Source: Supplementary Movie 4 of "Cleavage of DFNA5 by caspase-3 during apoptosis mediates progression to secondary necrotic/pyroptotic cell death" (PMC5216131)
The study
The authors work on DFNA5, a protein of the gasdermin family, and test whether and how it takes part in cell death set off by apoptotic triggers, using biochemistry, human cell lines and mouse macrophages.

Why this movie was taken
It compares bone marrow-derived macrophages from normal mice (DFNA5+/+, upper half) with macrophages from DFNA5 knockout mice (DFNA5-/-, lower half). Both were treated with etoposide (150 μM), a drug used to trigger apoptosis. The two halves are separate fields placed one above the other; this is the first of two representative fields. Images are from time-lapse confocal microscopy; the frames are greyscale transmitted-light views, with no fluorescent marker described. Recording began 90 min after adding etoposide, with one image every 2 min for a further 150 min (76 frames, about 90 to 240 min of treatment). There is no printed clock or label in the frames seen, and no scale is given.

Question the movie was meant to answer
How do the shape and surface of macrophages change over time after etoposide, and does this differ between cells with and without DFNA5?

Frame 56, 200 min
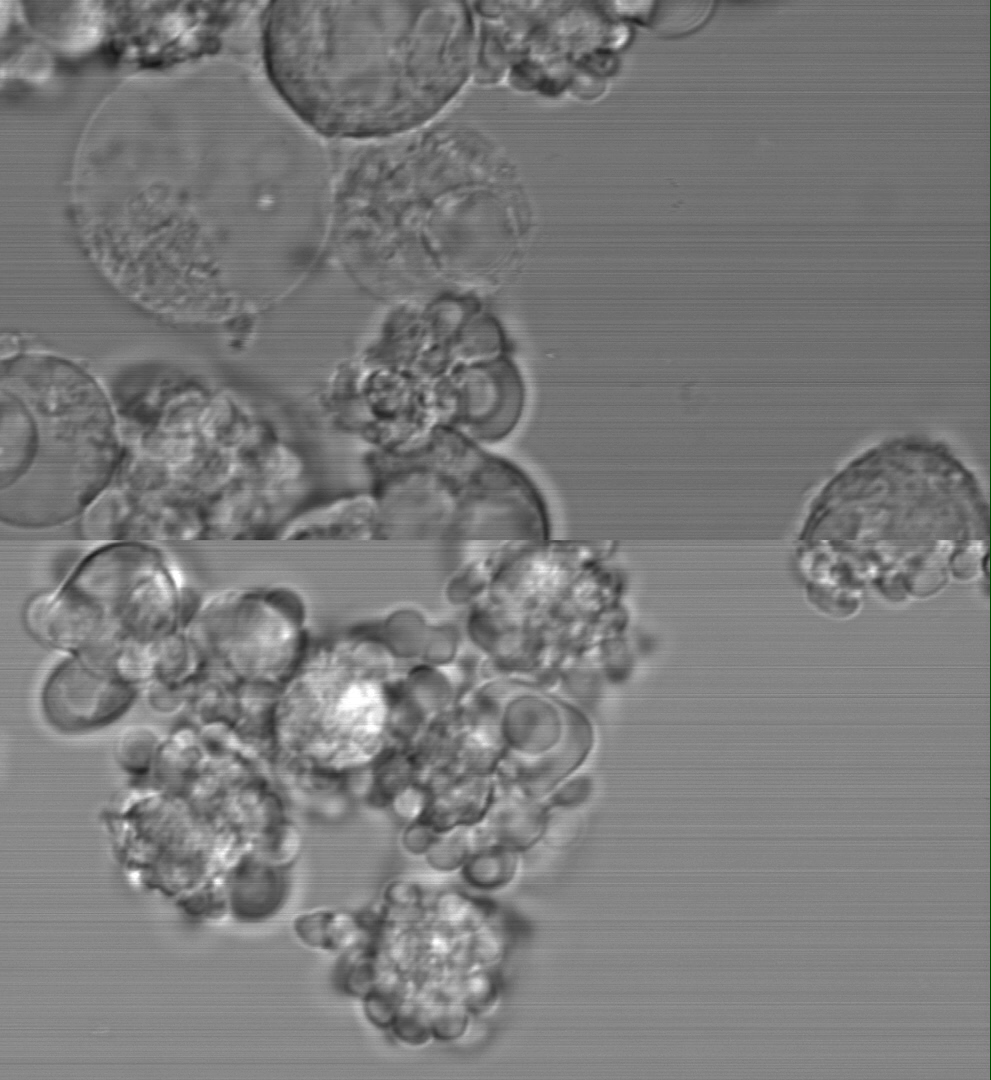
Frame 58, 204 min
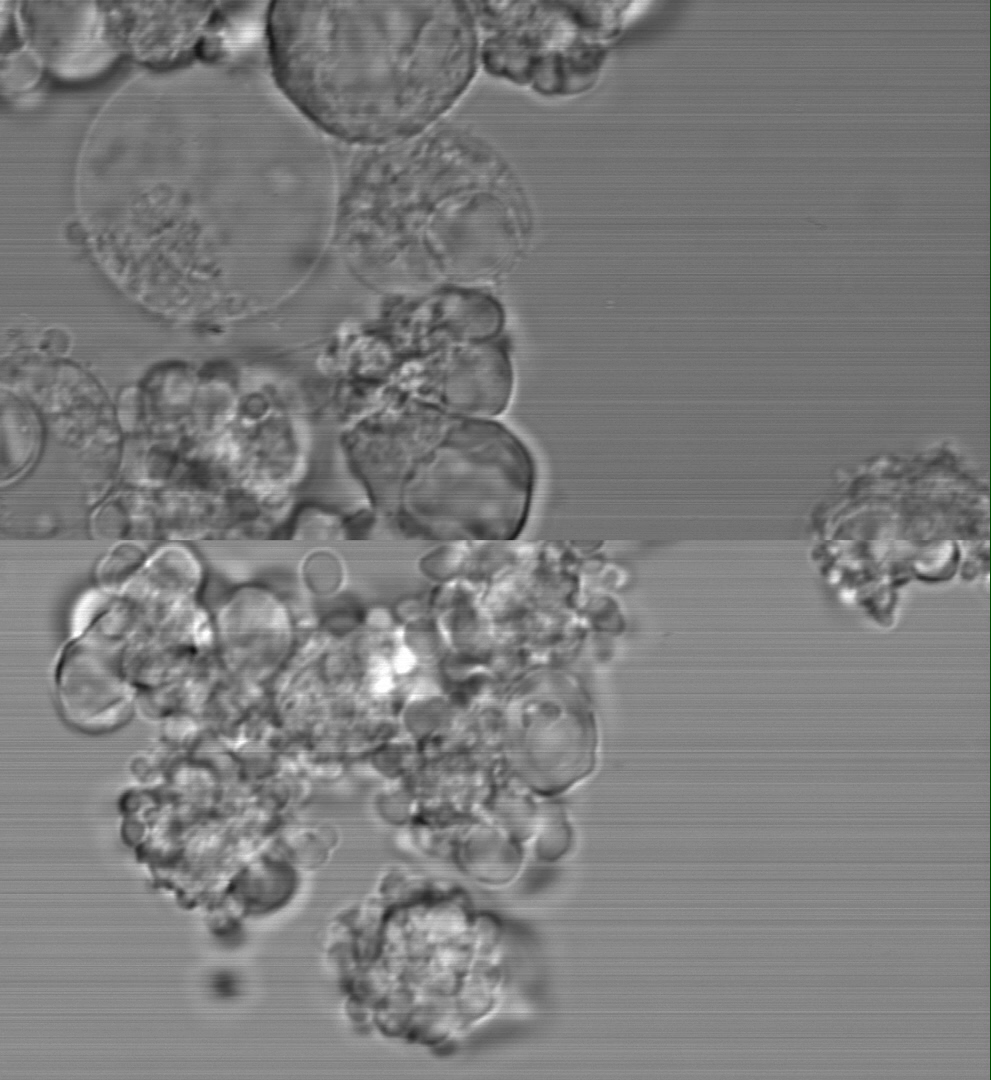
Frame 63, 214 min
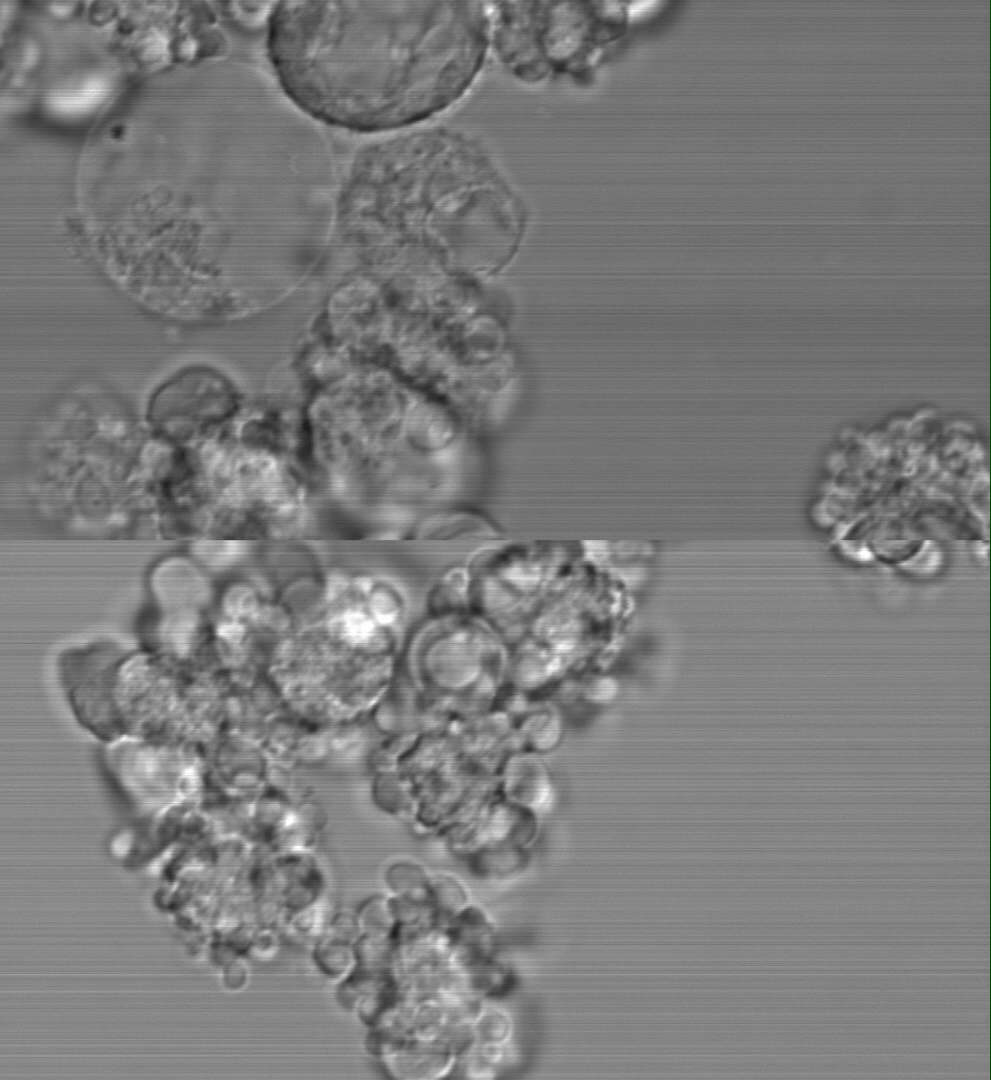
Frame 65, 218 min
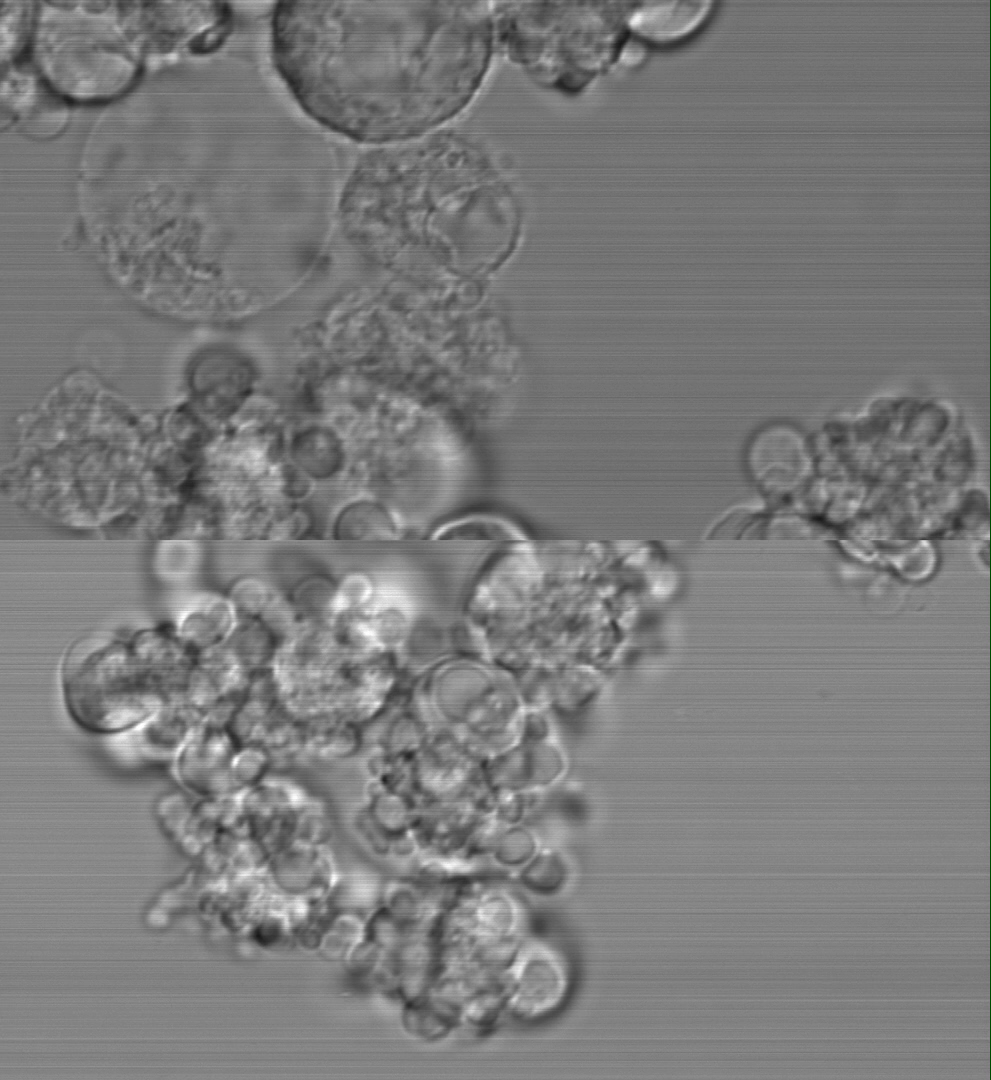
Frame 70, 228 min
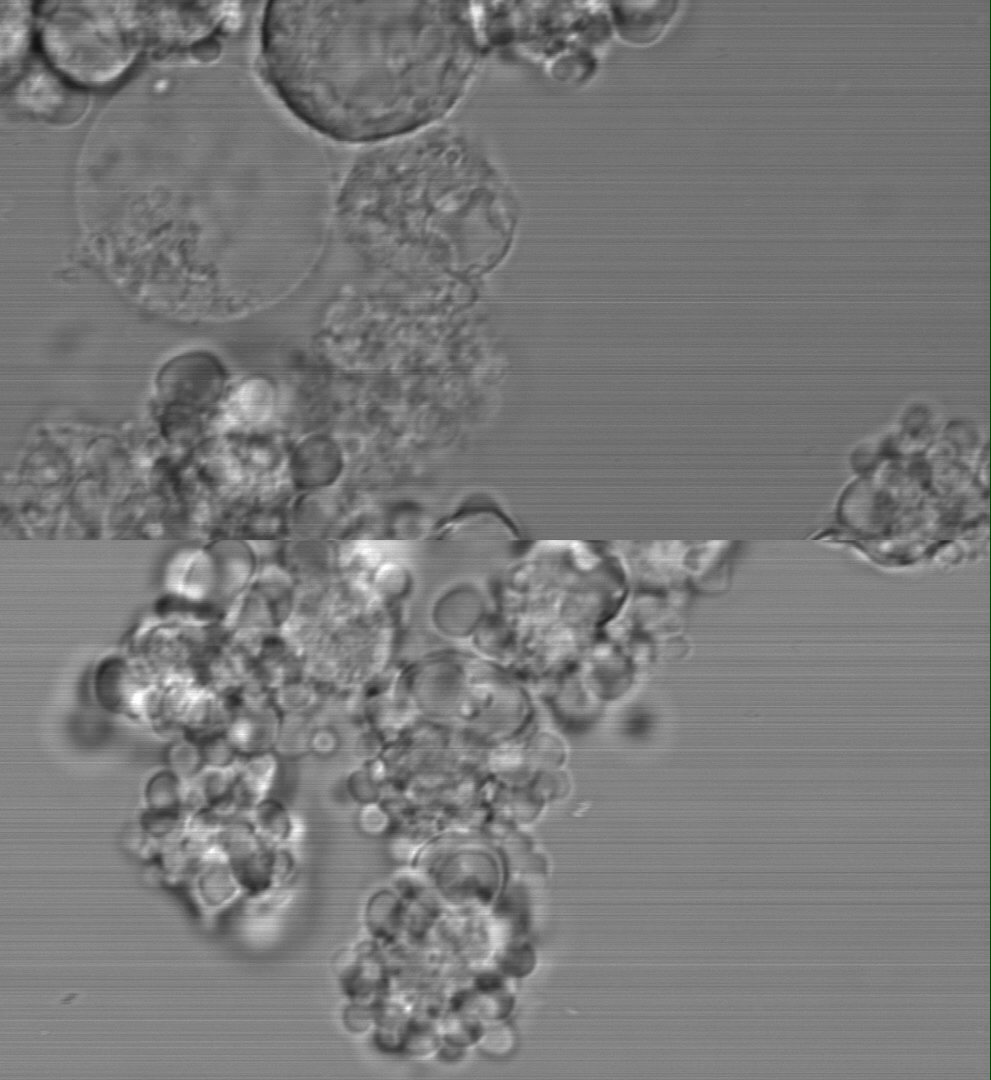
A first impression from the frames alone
The earliest-dying knockout cell may settle into a quiet granular sphere, a candidate for lysis without DFNA5. The frames show a round, evenly granular body at the position of the first knockout cell to shrink. From about 210 to 240 min it keeps nearly the same size and place and has few blebs of its own, while neighbours keep reshaping. Its texture resembles the pale granular remnants of DFNA5+/+ cells, though its outline is more distinct. It has been dying longest, so it is the knockout cell most likely to have reached secondary necrosis. Alternatives are a condensed corpse with an intact membrane and exhausted ATP, or one lobe of the cell. This bears directly on whether DFNA5 is required for lysis or only sets its timing and shape.

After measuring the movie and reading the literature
Oldest dying knockout cell rounds up, probably unlysed
One dying macrophage lacking DFNA5 ends as a grainy ball, but its edge stays bright and sharp in every late frame, unlike the pale remains of burst normal cells, so it is probably still intact when the movie stops, though no dye was used to prove it.

The test this claim needs is dye entry or enzyme release from this one cell. It cannot be run: the movie is transmitted light only. What follows rests on shape and contrast in 1 body of 1 movie.

The first reader asked whether the knockout cell that dies first has burst by the end, which would be lysis without DFNA5. The object exists. The upper-middle of six DFNA5-/- cells shrinks and blebs first, at frames 9-13. A round granular body occupies its position at frame 56 and most clearly at 69-76, with a radius of 54-60 px. Identity is probable only: the cell is lost in the tangle at about frames 25-45, and I matched six starting cells to six clusters by eye. It is not still: it drifts about 60 px and carries or underlies blebs to about frame 67.

DFNA5+/+ cells that lyse in view serve as the positive control. One measurement favours lysis: the body's interior contrast falls gradually to 10-12, the remnants' range. But unlysed cells are as low. The edge points the other way. Its brightness step is 28-49 in 8 of 8 frames from 69 to 76, with 9-11 of 12 sectors above 20, against 8-12 in 6 of 6 DFNA5+/+ remnants across two movies. The caveat is that unlysed controls range from 10 to 55, so a weak edge would not have proved lysis, and touching neighbours may strengthen this one. Texture correlation between frames, which I first counted as mild support, is uninformative: the body often scores no better than search-matched nulls of 0.35-0.46.

The best reading is a rounded apoptotic corpse past most of its blebbing, not visibly lysed (about 70%). That a sharp edge means a closed membrane is inferred; the cause of rounding is untested. Compact lysis is about 18%, a lobe or wrong cell about 12%. In Movie 5 no knockout cell, of about a dozen viewed, forms such a sphere or ghost, but a few small knockout apoptotic bodies turn pale at frames 75-76, which may be fragment lysis or focus.

The source paper fits this: at 4 h two knockout corpses have essentially PI-negative nuclei. It also plots residual knockout permeabilisation, by LDH at 8 h and by PI between 3 and 6 h. Later papers report secondary necrosis without GSDME in several cell types, including macrophages. Even if this cell had burst, only its compact shape would be new. Interest is low.

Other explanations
1. Late lysis without DFNA5 leaving a compact remnant, about 18%. For: gradual fall in grain contrast, loss of blebs, about 130 min since it began to die; population LDH and PI data allow some KO permeabilisation; in Movie 5 a few small KO apoptotic bodies become pale at frames 75-76, so loss of contrast without DFNA5 may occur in fragments, though focus could explain it. Against: edge in 8 of 8 late frames; no contrast step.
2. A lobe, apoptotic body or a neighbour's part rather than the first cell's main body, about 12%. For: tracking is broken at about frames 25-45 and at frame 68. Against: constant size; six-to-six positional matching by eye.
3. Focus artefact: certainly adds to frame-to-frame change and could contribute to the fall in texture, but the body is crisp at frames 72, 75 and 76, so it does not create it.

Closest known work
Nearest: PMC5216131 (source; passages and Figs opened): same cells, drug and dose; shows KO lysis reduced, not absent, in populations, and PI-negative KO corpses at 4 h. Left over: only the fate and shape of this one cell.
PMC5830643 (passages opened): Dfna5 loss in Casp1/11-deficient immortalised macrophages neither prevents nor delays membrane damage after flagellin. Same question; different trigger, dye and LDH readout.
PMC8720079 (passages opened): Gsdme KO L929 cells take up SYTOX Blue later than controls but still do; different cells and trigger.
PMC6288192 (passages opened): GSDME loss does not alter secondary necrosis in Jurkat or THP-1 cells, with live DIC.
PMC12697764 (passages opened): etoposide secondary necrosis in GSDME KO HeLa with unchanged kinetics, 48 h; different cells.

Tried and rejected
Interior RMS as a lysis marker: unlysed cells also score low. Frame-to-frame texture correlation: 0.90 or more in fixed remnants, but in the moving KO cluster the body (0.34-0.74), other KO bodies (0.33-0.52) and living KO cells (0.32-0.62) overlap search-matched nulls (0.35-0.46); I withdraw it as evidence either way. Wide-window rim amplitude: contaminated by neighbours, replaced by the narrow fit and sector test. Mean brightness: does not separate states. Sliding-window contrast over the whole KO field: flat at 17-19, too coarse. Pre-lysis control positions in a check were placed by eye.

